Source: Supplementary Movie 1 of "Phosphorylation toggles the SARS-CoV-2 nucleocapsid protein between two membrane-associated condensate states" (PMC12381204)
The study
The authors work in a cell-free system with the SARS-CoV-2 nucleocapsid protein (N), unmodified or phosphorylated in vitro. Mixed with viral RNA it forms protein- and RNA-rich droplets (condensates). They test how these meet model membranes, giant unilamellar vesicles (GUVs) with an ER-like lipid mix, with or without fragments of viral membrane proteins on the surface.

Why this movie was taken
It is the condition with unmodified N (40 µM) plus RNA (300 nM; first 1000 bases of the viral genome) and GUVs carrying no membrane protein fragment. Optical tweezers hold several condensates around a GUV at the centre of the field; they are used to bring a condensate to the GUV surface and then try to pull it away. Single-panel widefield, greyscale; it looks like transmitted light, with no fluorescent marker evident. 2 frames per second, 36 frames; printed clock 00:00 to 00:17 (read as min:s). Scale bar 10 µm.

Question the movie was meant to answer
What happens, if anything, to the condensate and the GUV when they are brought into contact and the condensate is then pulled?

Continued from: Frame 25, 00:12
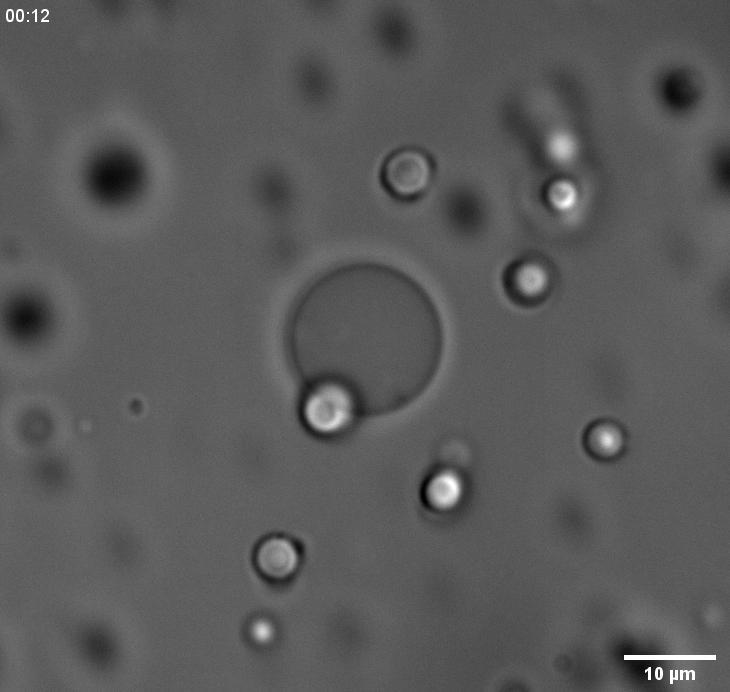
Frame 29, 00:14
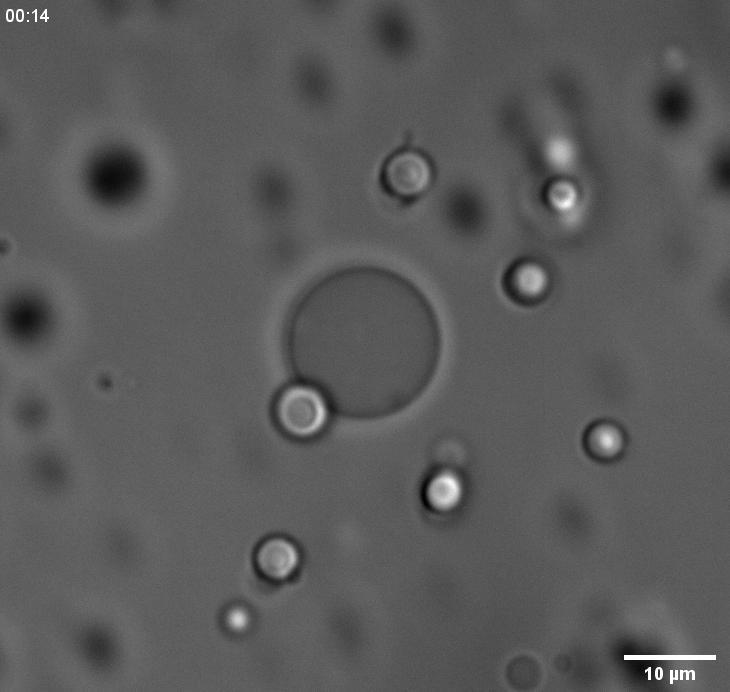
The tweezers appear to have started a third withdrawal, after the unmodified N-RNA condensate rested against the bare ER-like bilayer for roughly two seconds. For most of this interval the two travelled together, each moving about 0.7 µm with their overlap unchanged, so the push was carried into motion of the whole GUV rather than deeper denting. In the last half second the condensate retreated about 3.4 µm, partly sideways along the membrane, and its centre now lies nearly 2 µm outside the vesicle outline, with its edge still touching or overlapping.

The GUV followed by about 1 µm, roughly along the line joining the two. Weak N-lipid adhesion, recoil of a shallow dent or suction into the narrowing contact could each do this, and nearby free particles moved partly the same way. The glare has again given way to an even ring, which supports overlap optics over wetting. The bilayer shows no tube or neck; release is not yet visible.

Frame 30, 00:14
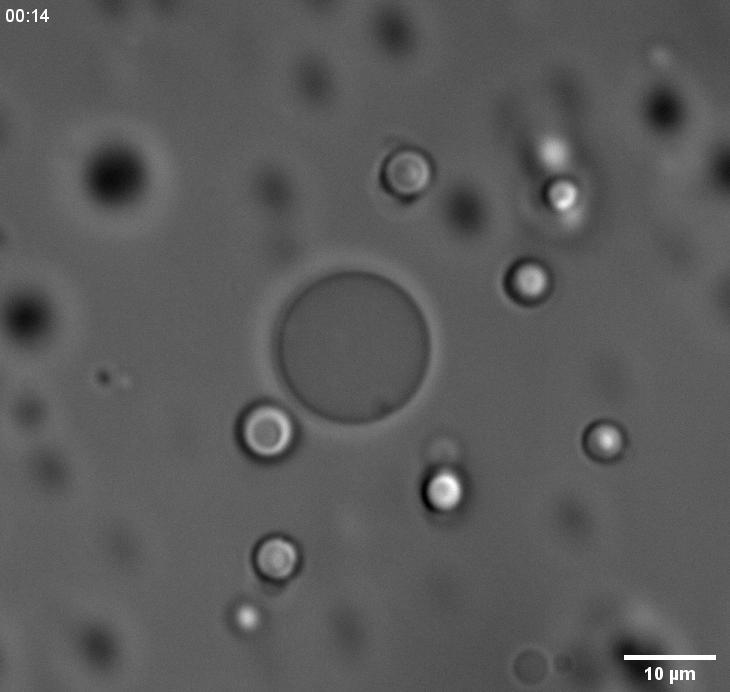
The unmodified N-RNA condensate has come off the bare ER-like bilayer a third time, so a sideways approach and about two seconds of resting contact again formed no bond able to withstand the tweezers. In half a second the condensate retreated about 4.3 µm, now more directly away from the GUV, leaving roughly 1.5–2 µm of buffer between them.

The GUV followed by about 1.3 µm in nearly the same direction, while free particles moved in mixed directions, so a shared flow is unlikely. Brief N-lipid adhesion that then broke could explain this, as could suction and liquid drag as the gap opened; frames half a second apart cannot show whether the GUV moved before or after release.

The membrane is smooth at the former contact, with no tube, and the condensate keeps its size and ring. The dark speck on the GUV was already faintly visible and lies well away from the contact, so it is unlikely to be residue left by the droplet. Three releases make poor holding by these lipids look reproducible for this pair.

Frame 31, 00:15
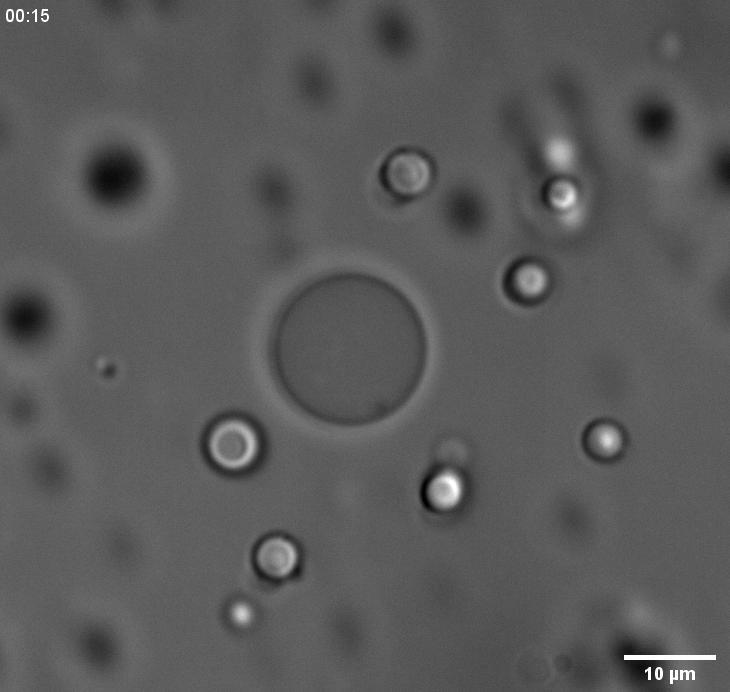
The trapped, unmodified N-RNA condensate is moving freely away from the bare ER-like bilayer, confirming the third release. It travelled about 4 µm, partly sideways around the GUV, and the clear buffer between them widened from roughly 1.5 to nearly 5 µm.

The GUV shifted only about 0.5 µm toward it, well below the 1.3 µm of the previous step, although the condensate moved almost as far. This fading response suits liquid drag, which weakens with distance, and perhaps a soft hold opposing it, since the GUV is now over 1 µm from the place it has twice returned to. A lipid tube would keep pulling at nearly constant force as it lengthened, so a lasting tether is unlikely. Brief adhesion that broke at release remains possible.

The bilayer is smooth and its size unchanged, and the condensate keeps its round, even ring. The faint speck moves with the GUV, so it is probably attached to the membrane or inside the vesicle.

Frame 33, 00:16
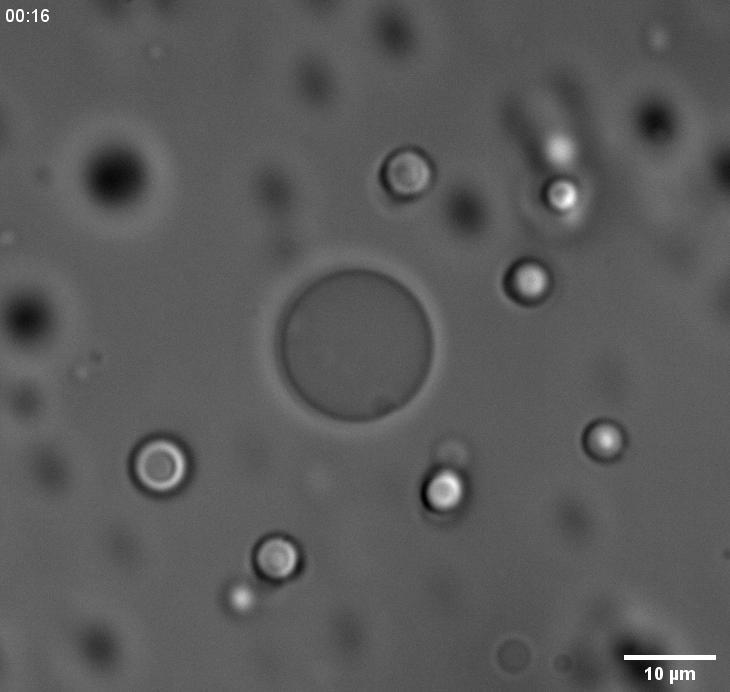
The tweezers have carried the unmodified N-RNA condensate well clear of the bare ER-like GUV, making this the strongest test yet for a hidden lipid link. It retreated about 6.5 µm in the first half second, the fastest withdrawal step so far, then slowed to about 2 µm, widening the buffer gap from roughly 5 to 13 µm.

The GUV barely moved during the fast step, then went about 0.6 µm away from the condensate, again back toward its usual place. A typical tether force of a few piconewtons should drag a free vesicle of this size many micrometres per second toward the droplet. The GUV appears at most softly held, returning over about a second after each pull, so a lasting tube is now very unlikely. The weak response also fits liquid drag fading with distance, supporting drag or suction for the following seen near contact, though brief adhesion stays possible.

Both partners remain round and unchanged in size. N-lipid contacts, if any formed, have evidently been reversible.

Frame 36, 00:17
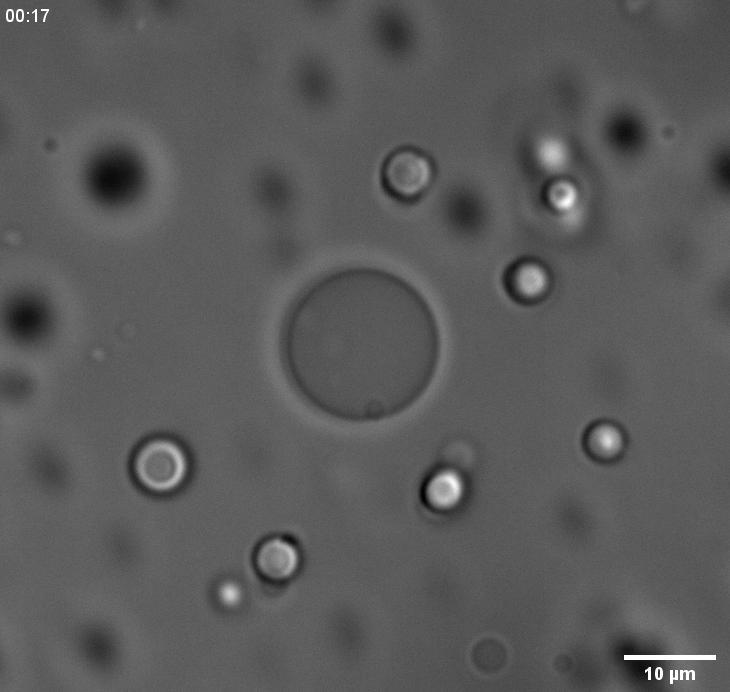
The unmodified N-RNA condensate and the bare ER-like GUV end the movie as separate, intact bodies, so three rounds of contact left no visible lasting bond. The trap now holds the condensate still, while the GUV moves slowly another 0.6 µm or so away from it, widening the buffer gap to about 14 µm. That brings the GUV back to within about 0.3 µm of where it began, as it came back after the earlier releases, so a soft restoring force explains the motion better than drift. A lipid tether would draw it the other way.

The small body at the GUV's margin shows again as a tiny ring, as it did around 00:03–00:04, and has shifted nearly 2 µm along the inner side of the membrane. That suggests a small vesicle enclosed in the GUV or a lipid bud moving in a fluid bilayer, though rotation of the whole GUV could also carry it.

For this pair, N-lipid contacts alone are too weak or too slow to hold against the tweezers. Slowness is possible because N-RNA droplets reconstituted elsewhere exchanged N over minutes, not seconds (PMC7820290). The result would fit a need for M or another membrane partner, which only the companion conditions can test.

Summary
Unmodified SARS-CoV-2 N crosslinks RNA through many weak contacts, forming dense, round condensates. The GUV offers them an ER-like bilayer without viral protein, so only N-lipid or RNA-lipid contacts could hold the two together. The partners start apart (00:00). The same condensate, most likely steered by the tweezers, then meets the GUV three times. It touches at 00:01, presses in by 00:02 and is free later in 00:03. It returns at 00:05, overlaps so deeply during 00:06 that it most likely slides above or below the GUV's equator, comes back to edge contact by 00:08 and is free by 00:09. The third contact begins at 00:11, and after about two seconds of resting contact it separates during 00:14. The GUV shifts when pushed and follows briefly when the condensate withdraws. After each release it goes back toward the same place over about a second, ending within about 0.3 µm of its start. Apparent denting or wetting vanishes each time. By 00:17 about 14 µm of buffer separates two round, intact bodies. Any adhesion was therefore reversible and weaker than the pull.

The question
Contact produces only brief, reversible changes, and the pulled condensate leaves the GUV with no visible spreading, residue, tube or rupture. For this pair the movie answers clearly: the separations at 00:03, 00:09 and 00:14, and the wide gap at 00:17, show no lasting adhesion after contacts of a few seconds. It answers only partly how the surfaces interact. The GUV's following during withdrawal (00:03, 00:08, 00:14) is of the order expected from dragged liquid, but suction or short-lived sticking could add to it, and a nanometre-scale bond or lipid coat would be invisible. N-RNA droplets can be viscous (PMC7820290), so contact of seconds may also be too short for them to spread.

The study's companion movies support a need for a membrane partner. Phosphorylated N condensates also come away from GUVs without a fragment. Unmodified N condensates stay on GUVs carrying the Nsp3 fragment, and on GUVs carrying the M fragment they stay for minutes, with one becoming partly wrapped. One condensate and one GUV here still cannot show generality.

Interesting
The GUV's repeated return to one place suggests a soft restoring force, perhaps stray trap light; its source is not visible. Because it is soft, a piconewton tether should still have pulled the GUV along. Watching a displaced GUV with the traps off would test this.

The GUV appears to carry a tiny vesicle or bud. A faint ring lies inside its outline in the first seconds, is clear at the margin by 00:03–00:04, continues as a speck near that margin for most of the movie, and is a ring again at 00:17. I am moderately confident that it is one object that moves along the membrane or turns with the GUV. Membrane dye and confocal stacks would test this.

The manipulated condensate changes from a bright centre (00:00) to a wide, even ring (00:17), with much of the change between the start and end of the second contact, while its outer dark rim hardly widens. Height or focus is most likely; a lipid coat or internal reorganisation is possible but unsupported. Separately labelled N, RNA and lipid, imaged in three dimensions, would decide.

A small body approached a trapped neighbour and was no longer seen separately at 00:11. From then to the end that condensate had a bright, off-centre spot in place of its even ring, without clear growth, though so small a body would add little. The trap probably captured a droplet that then merged or stacked behind it; I am fairly confident of the capture, not of the merging. Two-colour droplets brought together in separate traps would reveal mixing and relaxation speed, hence fluidity.

